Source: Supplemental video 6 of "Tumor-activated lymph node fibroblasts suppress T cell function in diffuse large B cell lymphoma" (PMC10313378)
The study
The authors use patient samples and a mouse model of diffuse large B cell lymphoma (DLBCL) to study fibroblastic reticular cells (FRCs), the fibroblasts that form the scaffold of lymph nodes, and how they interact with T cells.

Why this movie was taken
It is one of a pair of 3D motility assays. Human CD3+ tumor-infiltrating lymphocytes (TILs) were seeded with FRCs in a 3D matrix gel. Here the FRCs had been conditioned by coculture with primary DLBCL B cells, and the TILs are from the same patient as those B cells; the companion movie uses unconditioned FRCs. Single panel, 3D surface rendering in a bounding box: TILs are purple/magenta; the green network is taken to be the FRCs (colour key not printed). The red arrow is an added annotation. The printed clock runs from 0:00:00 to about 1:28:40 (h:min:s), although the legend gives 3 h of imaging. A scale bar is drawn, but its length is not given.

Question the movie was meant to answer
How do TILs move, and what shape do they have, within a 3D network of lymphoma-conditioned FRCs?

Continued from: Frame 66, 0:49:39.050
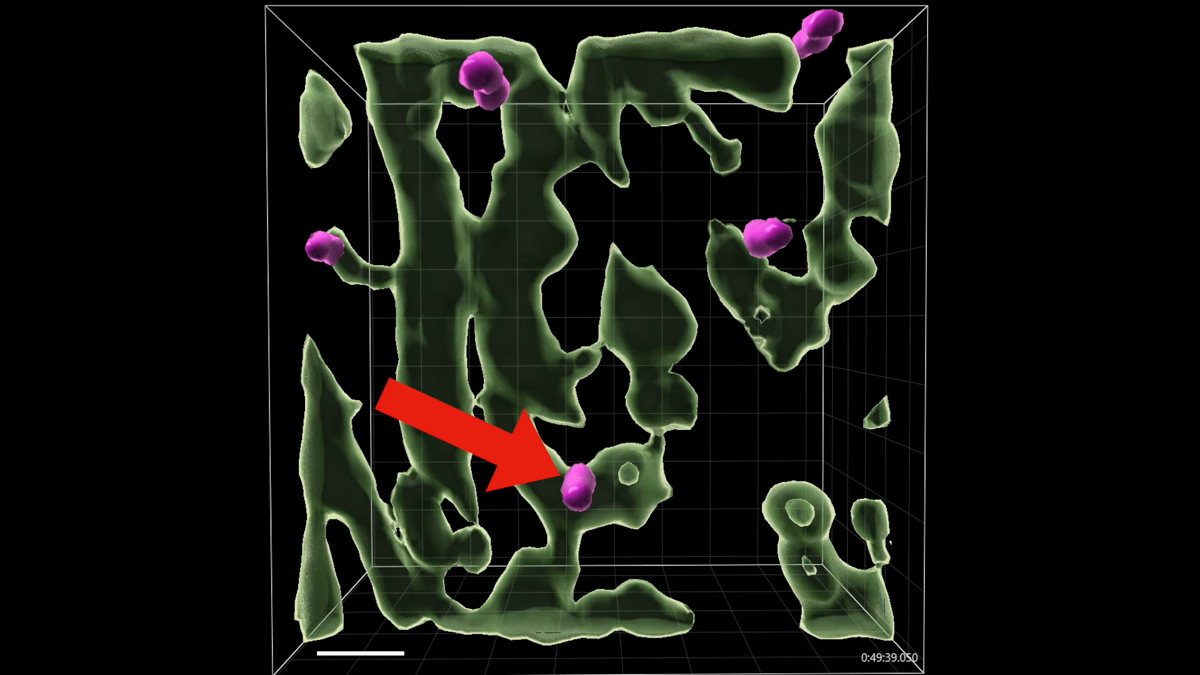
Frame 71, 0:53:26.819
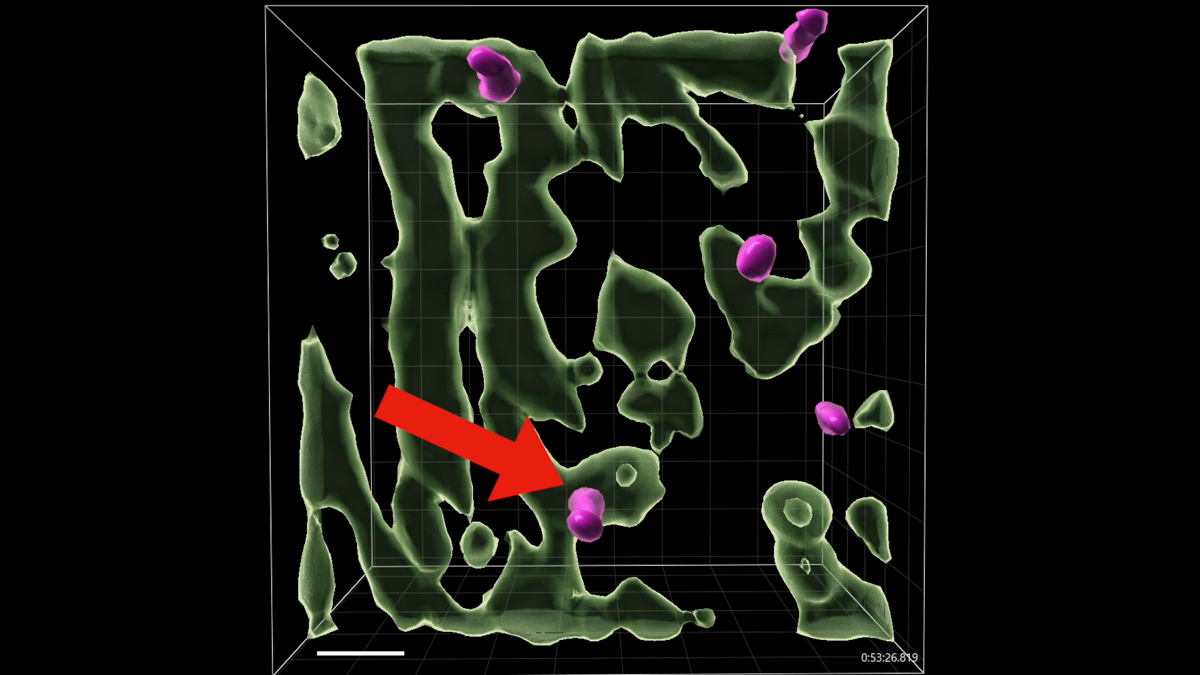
The arrowed TIL makes a short, incomplete move: it slides about half a cell length along the lower FRC toward its stalk while its smooth ovoid pinches back into two lobes. The waist could be a contractile ring helping push cell contents forward, but the similar dumbbell at 0:26 led to no sustained advance, so one step cannot show that crawling has begun.

The right-hand TIL smooths into an upright ovoid and shifts just under half a length onto the FRC lobe. The upper TIL tapers at its upper end nearly in place without lengthening, and the corner TIL's inner end now overlaps the upper FRC strand, possibly making contact. The left-edge TIL disappears. An ovoid TIL shows beside the small right-hand FRC fragment, only just over half a cell length from where one was seen at 0:42, so it could be that cell returning to view.

The central FRC's narrowing waist opens into a hole spanned by two thin bridges, and its link to the left strand is lost, through thinning, retraction or signal near the rendering threshold. The hooked left process breaks into fragments, which could again be threshold loss. The finger below the upper-right strand lengthens, perhaps as a growing FRC protrusion.

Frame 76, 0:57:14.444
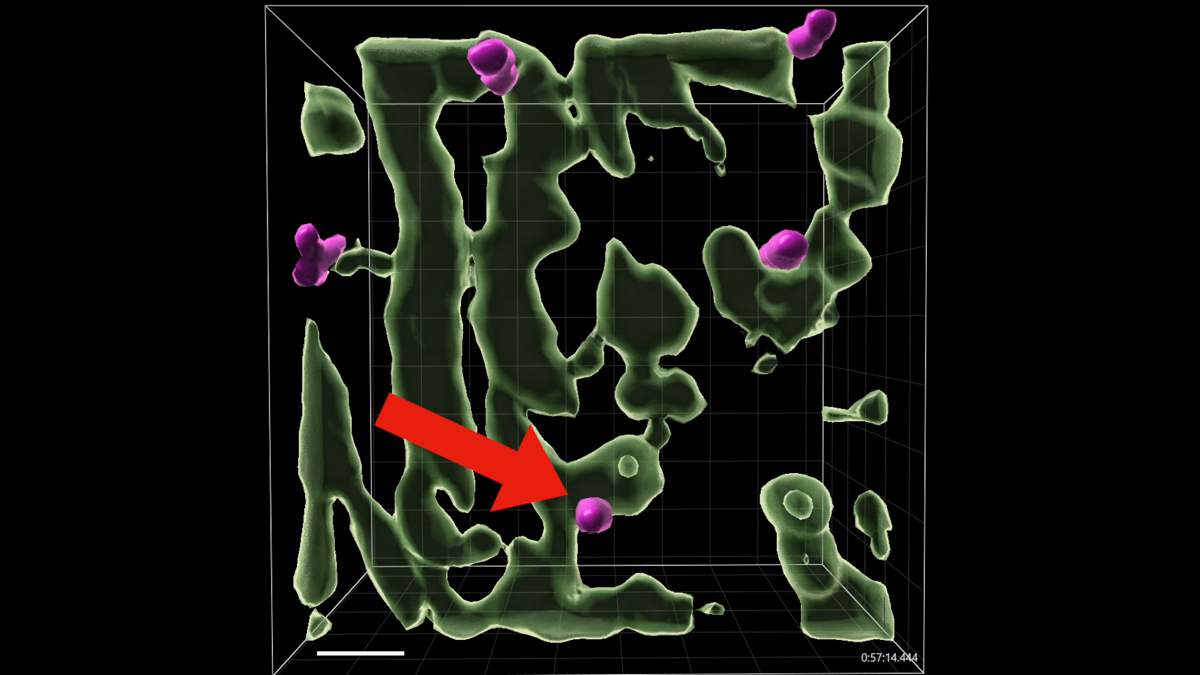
The arrowed TIL does not follow through on its short slide: it loses its upper lobe and rounds into a small, smooth body about where the lower lobe had been. Cortical actomyosin probably drew the rear lobe in without a new leading edge forming, although a dumbbell seen end-on would look similar.

The right-hand TIL reverses, moving just over half a cell length off the FRC lobe's arm toward the right-hand strand and becoming lobed, so this is back-and-forth movement rather than directed crawling. The upper TIL shifts its bulk to its upper end almost in place. The corner TIL overlaps the upper strand less, but its inner end still abuts the strand's tip, so contact may continue. A three-lobed TIL is back at the tip of the left FRC process, now rejoined; this favours one resident cell fading in and out of rendering, although its outline is about twice that at 0:49 and could include a second TIL. The TIL beside the right-hand FRC fragment is gone.

The central FRC's hole has closed and its left link has returned, while the upper-right finger has shortened, so these thin FRC parts are reversible or near the rendering threshold.

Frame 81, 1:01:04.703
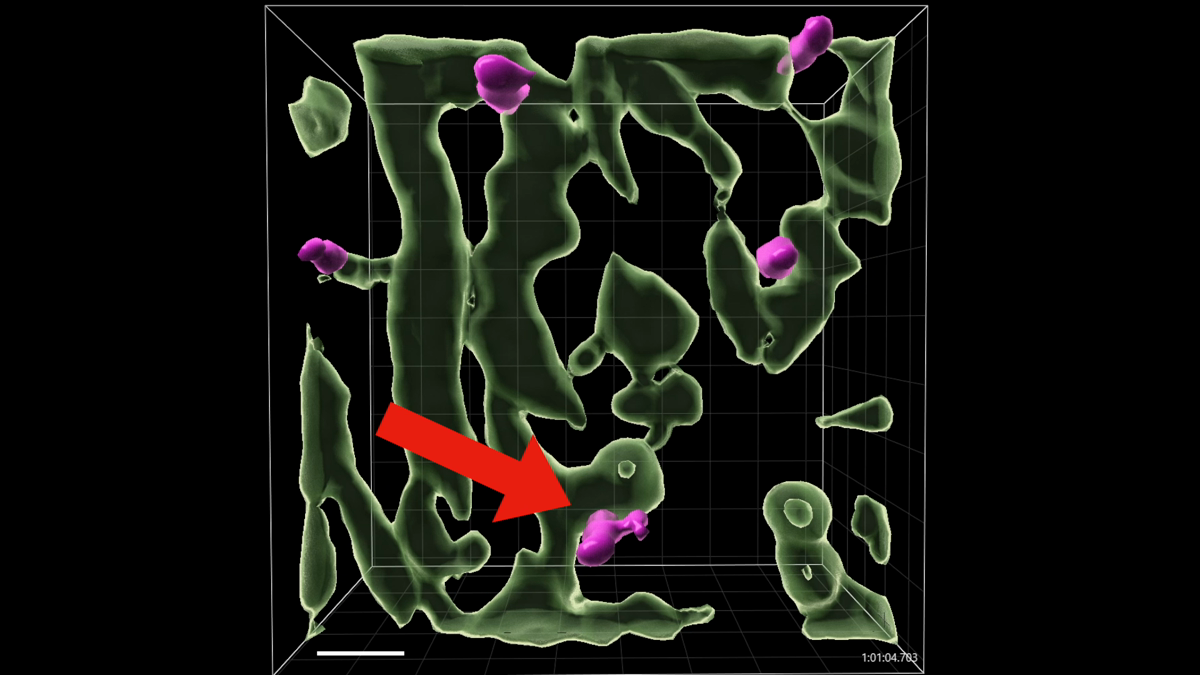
The arrowed TIL breaks out of its rounded pause and becomes protrusive again: within one recorded step its small sphere becomes a long, lobed body with a thin, knob-ended arm reaching along the underside of the FRC lobe. Actin-driven extension, perhaps with cortical blebbing, probably produces the arm. The cell's bulk moves only about half a cell length down beside the FRC stalk, roughly at right angles to the arm, so the arm could be a side probe or a still-attached process and has not yet led the cell. The outline more than doubles, which suggests the sphere was partly an end-on view or incomplete rendering, or that a second TIL has joined it.

The upper TIL puts out a pointed side process nearly in place, and the right-hand TIL rounds up again. The corner TIL shifts slightly inward without lengthening, so that its inner end overlaps the upper FRC strand again. The left-edge TIL loses a lobe and draws up to the FRC process tip.

The upper-right FRC finger lengthens again and nearly bridges to the lobe by beaded threads, while a cleft opens between that lobe and its neighbouring strand, so these links remain changeable.

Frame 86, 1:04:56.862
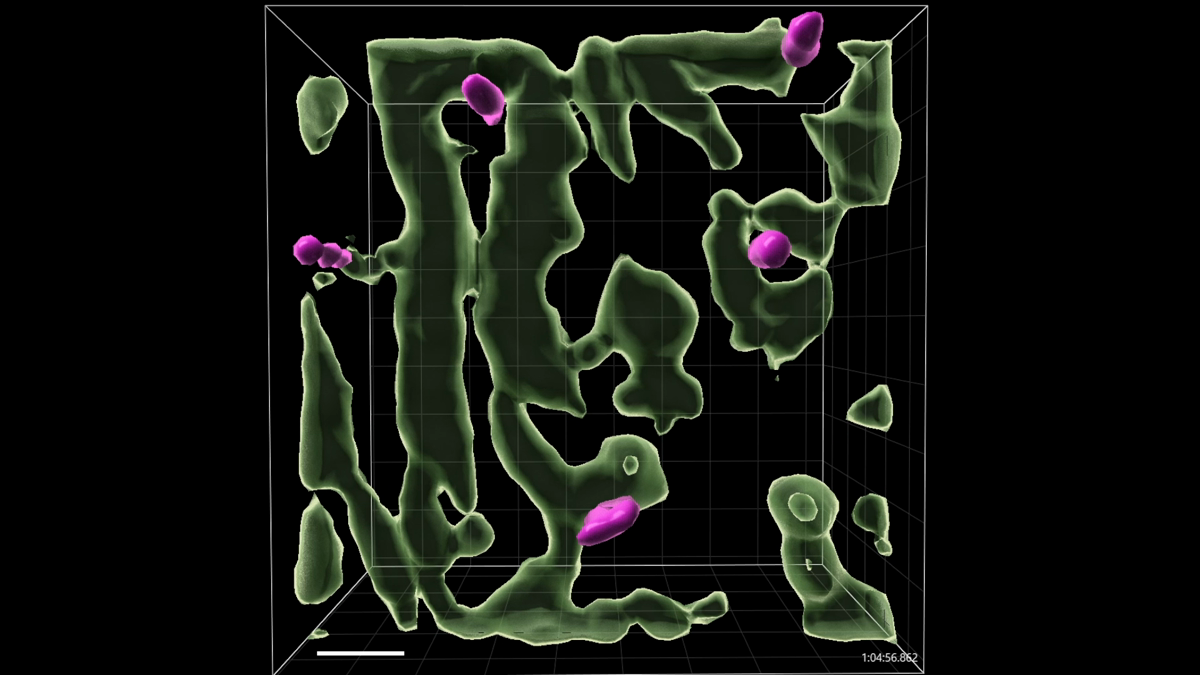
The lower TIL, which no longer carries the arrow, resolves its branched shape into a smooth spindle lying along the underside of the FRC lobe. Its long axis roughly follows the earlier arm, and one end nearly reaches where the knob was, so cell contents probably flowed into the arm as actomyosin drew in the side lobes. That makes a trailing tail less likely. The centre moves only about a quarter of a cell length, so this is polarised shape without crawling; the lobe may simply be guiding its alignment.

The upper TIL withdraws its side process, becomes a smaller ovoid with a short tail and shifts almost half a length into the gap between strands. The left-edge TIL stretches into a beaded chain at its FRC process. The corner TIL keeps its length and lies with its lower body over the end of the upper FRC strand, so possible contact persists.

The right-hand TIL stays round as FRC outlines nearly encircle it, although depth could create that apparent enclosure. The upper-right beaded link is lost and the central FRC's waist refills, again showing changeable links.

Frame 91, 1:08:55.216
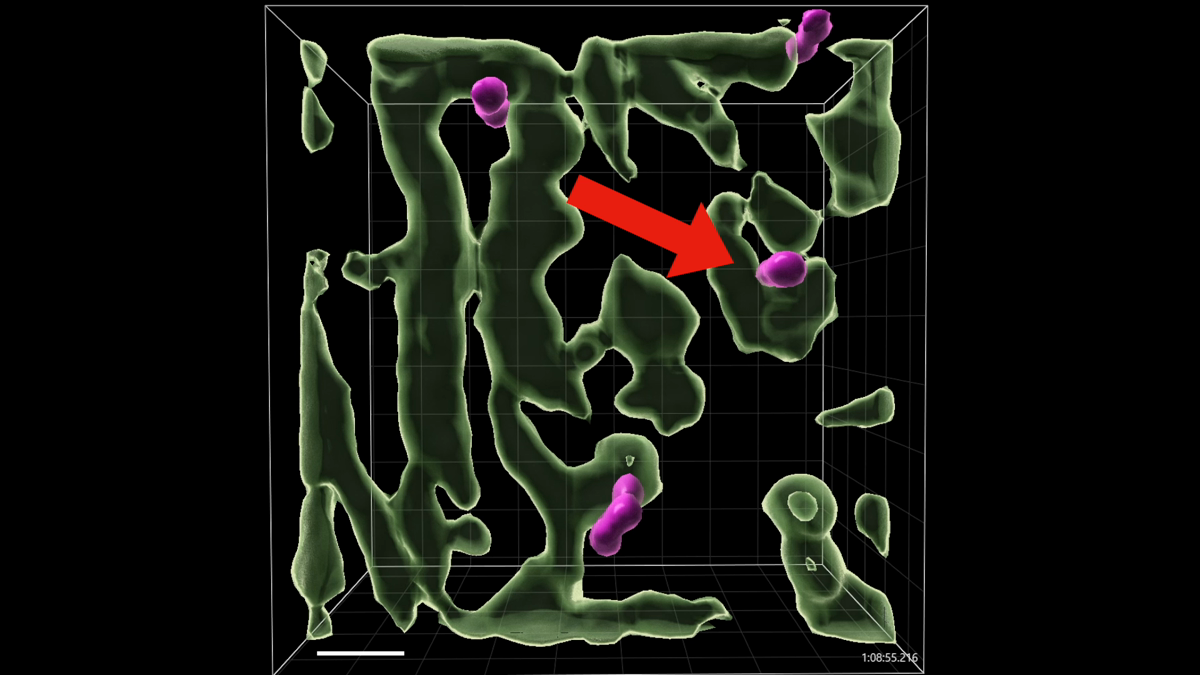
The right-hand TIL, arrowed again, ends its round pause with a small step. It becomes a blunt ovoid with a small side lobe and slides about half a cell length deeper onto the FRC lobe, whose gap beneath it has filled in. The side lobe may be a weak protrusion or a retracting rear, and one step cannot tell which. This movement argues against tight confinement by the FRC ring, though the cell still has not left the lobe.

The lower TIL swaps its smooth spindle for a steeper, three-lobed chain that is about a third longer, while its centre shifts less than a quarter of a cell length. It thus elongates further without crawling; uneven cortical contraction could bead an extending cell, but a second TIL in line would look similar. The upper TIL turns bilobed nearly in place, and the corner TIL thins, its inner end at the upper FRC strand.

The left-edge TIL disappears again, so its earlier beading may partly have been fading signal. The right-hand FRC lobe's upper arm narrows and nearly parts from the neighbouring strand, another changeable link.

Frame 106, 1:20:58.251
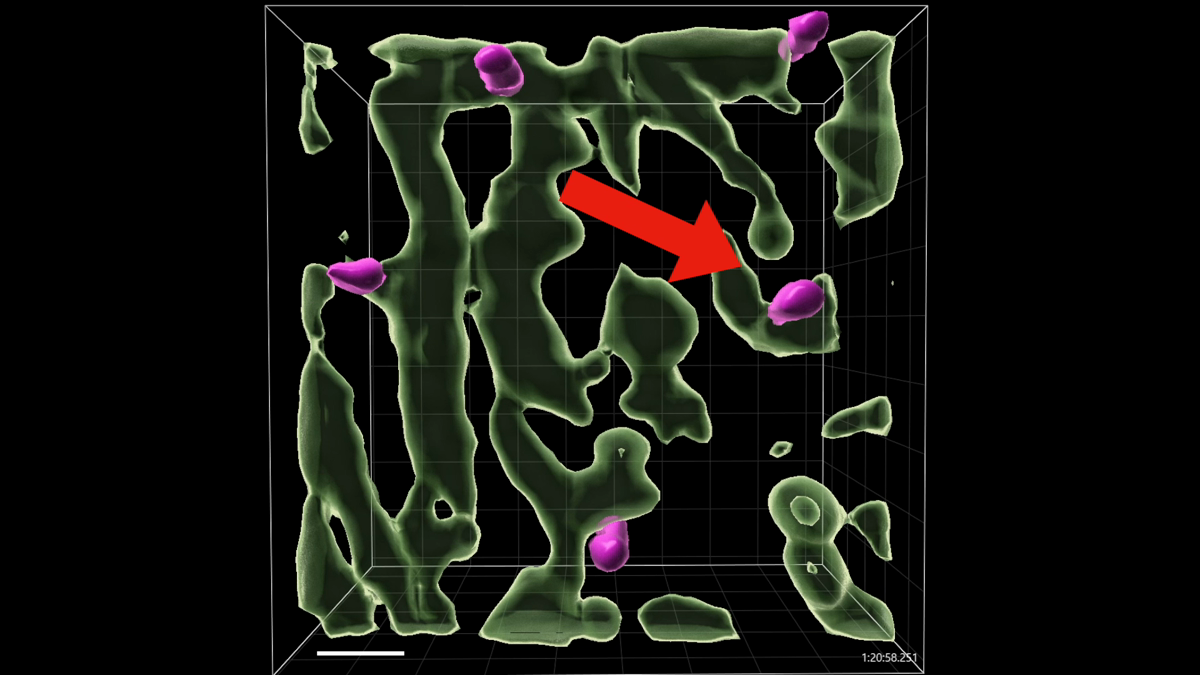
The arrowed TIL mostly reshapes, then makes one modest move. It rounds up nearly in place for two recorded steps, then becomes a tapered ovoid and shifts about two-thirds of a cell length into the hollow of the FRC lobe. It probably repolarised briefly, but the lobe's upper part thinned to a curved cup at the same step, so the FRC may have carried it.

The lower TIL pulls its three-lobed chain into a shorter body, shifting about a third of its former length off the lobe, probably by cortical contraction. The upper TIL briefly becomes a long, bulky mass along the upper strand, then a compact cell overlying it; a passing second TIL could again explain the extra bulk. The left-edge TIL reappears and stretches between its FRC process and the strand at the volume's edge, possibly gripping both.

The FRC piece above the arrowed TIL now continues from the upper strand at three consecutive time points, narrowing to a bulb-tipped process at the last, so what I called the lobe's upper arm may belong partly to that strand. The lower sheet splits stepwise, suggesting retraction or thinning.

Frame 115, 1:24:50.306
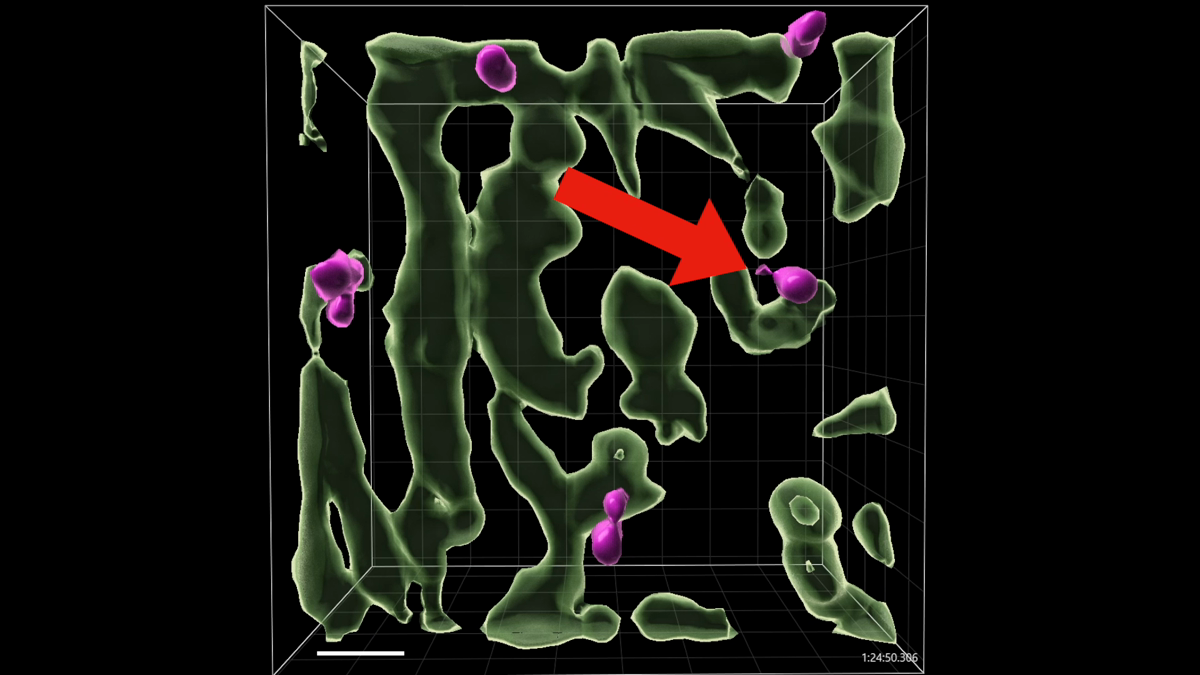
The TILs again turn contractile and protrusive activity into new shapes rather than travel. The arrowed TIL gathers into a rounder body and puts out a thin, knob-ended process across the hollow of its FRC lobe, while its bulk shifts only about a third of a cell length, staying at that lobe. The process points in a different direction from the previous taper, so the brief polarity did not persist; it could be a probing extension or a stretched, still-attached tail.

The lower TIL lengthens into a dumbbell, its upper lobe now lying over the FRC lobe, probably through cortical constriction as the cell extends. The upper TIL rounds up and the corner TIL hardly changes. The left-edge TIL becomes a larger three-lobed body that still overlaps the edge strand, while the FRC process it had reached loses its link to the left strand, leaving a fragment behind the cell. It therefore parts from the left strand rather than the edge, and the extra bulk could include a second TIL.

The left and central FRC strands close the small gap between them, while the bulb-tipped process separates from the upper strand. Thresholding could contribute to both.

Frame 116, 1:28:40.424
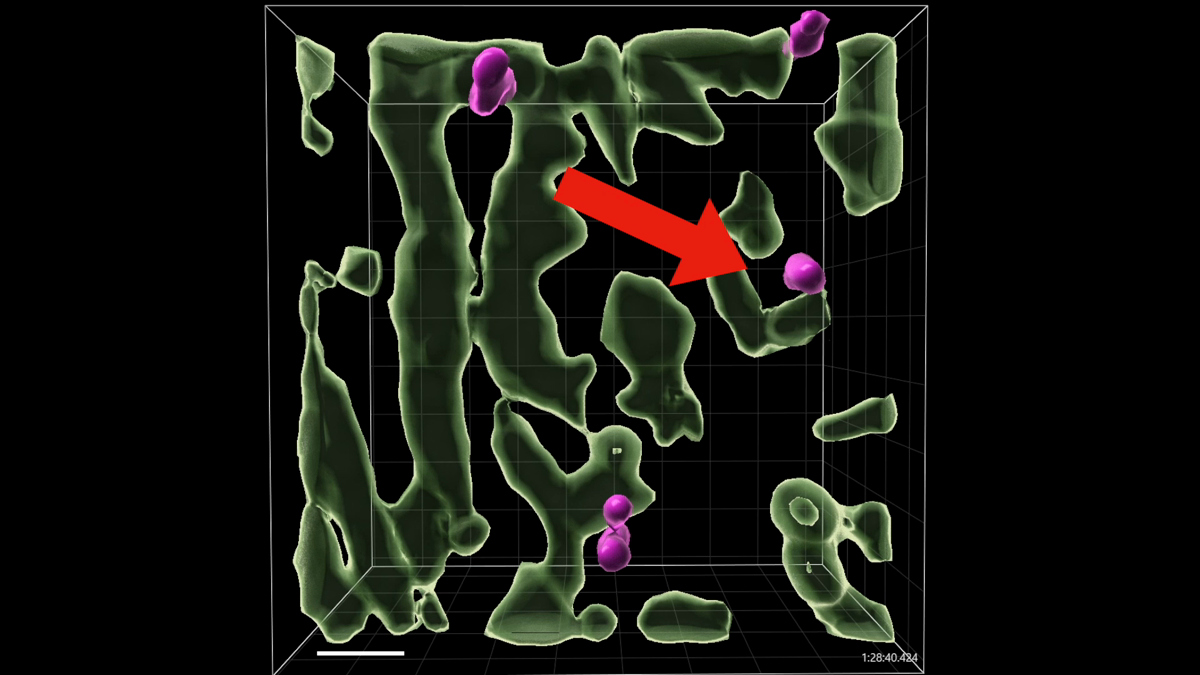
The arrowed TIL ends the recording in another pause: it withdraws its knob-ended process and becomes a compact, nearly round body at the tip of its FRC lobe. Its bulk shifts only about a third of a cell length, roughly across the direction in which the process pointed, so the process was a failed probe or a retracted tail, not a leading edge.

The lower TIL pinches further, into an upper bead barely joined to a two-lobed lower part, almost in place. Extreme cortical constriction could do this, but so thin a link reopens the possibility of two touching cells. The upper TIL lengthens into two lobes reaching the gap between strands, and the left-edge TIL disappears again.

The left-central FRC gap reopens, so its closure was temporary.

Over 88 minutes, the TILs I could follow remodelled continually but mostly stayed local, with a typical step of about a fifth of a cell length in 3.8 minutes. This is consistent with active cortices and poor traction or unstable polarity, but this movie alone cannot show whether FRC conditioning is the cause.

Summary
FRCs form a scaffold that can guide and signal to T cells. A TIL crawls when actin extends its front, myosin draws in its rear, and adhesion or confinement supplies grip. Here the first two activities seem to continue without much travel. From 0:00 to 0:08, the two tracked TILs change shape nearly in place. By 0:19, the arrowed TIL elongates and moves about one cell length, nearly all within one recorded step, then rounds up at 0:23. The lower TIL cycles between dumbbell, ovoid, branched and spindle shapes (0:27 to 1:05) and ends nearly pinched in two at 1:28. If I followed identities correctly, the right-hand TIL ends about two and a half cell lengths from its start, while the FRC lobe beside it also shifts; the lower TIL ends just under two from its 0:19 position, and the upper and corner TILs less than half. The typical step is about a fifth of a cell length per 3.8 minutes. Active cortices with weak grip or unstable polarity probably explain this. A lingering antigen-receptor stop signal is another candidate: in other work, earlier receptor stimulation left T cells with several protrusions, no uropod and impaired migration for up to two hours (PMC2928276). Meanwhile the rendered FRC sheets become narrower, more separated strands, though many individual links open and close reversibly.

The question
The movie answers the question partly. The TILs I could follow move slowly and intermittently, and stay near the same FRCs. Their shapes keep changing: compact and multilobed at 0:00, elongated at 0:19, ovoid or bilobed at 0:49, spindle and round at 1:05, and round or dumbbell at 1:28. Elongation often occurs without travel. Only about five TILs could be followed, 3.8 minutes apart, in one view. A fast TIL could cross between time points and appear as a newcomer or a loss, so my tracks favour slow cells. In the companion movie with unconditioned FRCs, some TILs also stay local, and the projected shapes are similarly elongated (median length to width about 1.6, against 1.5 here). Brief, unlinked appearances are commoner there (about one detection in five, against one in fourteen), as more mobile cells or more rendering dropout would produce. Its typical step is slightly larger in cell lengths (about 0.26 against 0.19) but not when scaled to the unlabelled scale bars. With one field each, neither a slowing nor a shape effect of conditioning can be claimed; that needs calibrated 3D tracks from several fields.

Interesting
1. TILs stay at or return to particular FRC sites. The upper TIL remains by one notch throughout, the corner TIL keeps its inner end at one strand tip from about 0:53 to 1:28, and a left-edge TIL repeatedly reappears at one process (0:38, 0:49, 1:05). The corner TIL vanishes at 0:45 and returns in place at 0:49, so rendering dropout can imitate departure and return. Residency could mean adhesive or chemokine retention, or a simple trap. Confidence is moderate for the upper and corner TILs and low for the left one. Test by blocking LFA-1/ICAM-1 or CCR7, and with inert scaffolds.

2. TILs form deep waists (0:27, 1:28), and some outlines jump in size between time points: the upper TIL at 0:45 and 1:17, the lower at 1:01. This could be myosin-driven constriction, a squeeze through gel, two touching cells, or blebbing of a dying cell; the size jumps favour touching cells or rendering changes in some cases. I am confident of the shape but not the cause. Nuclear, membrane and caspase dyes with faster imaging, plus myosin inhibition, would separate these.

3. The FRC network thins between 0:00 and 1:28, its rendered area falling by about a tenth. The unconditioned network loses about a fifth over the same clock time, so thinning is not peculiar to conditioned FRCs. It could reflect FRC retraction, or fading signal under a fixed threshold. Confidence in retraction is low. Compare raw intensities, a second membrane label, and FRCs without TILs, then inhibit FRC contractility.

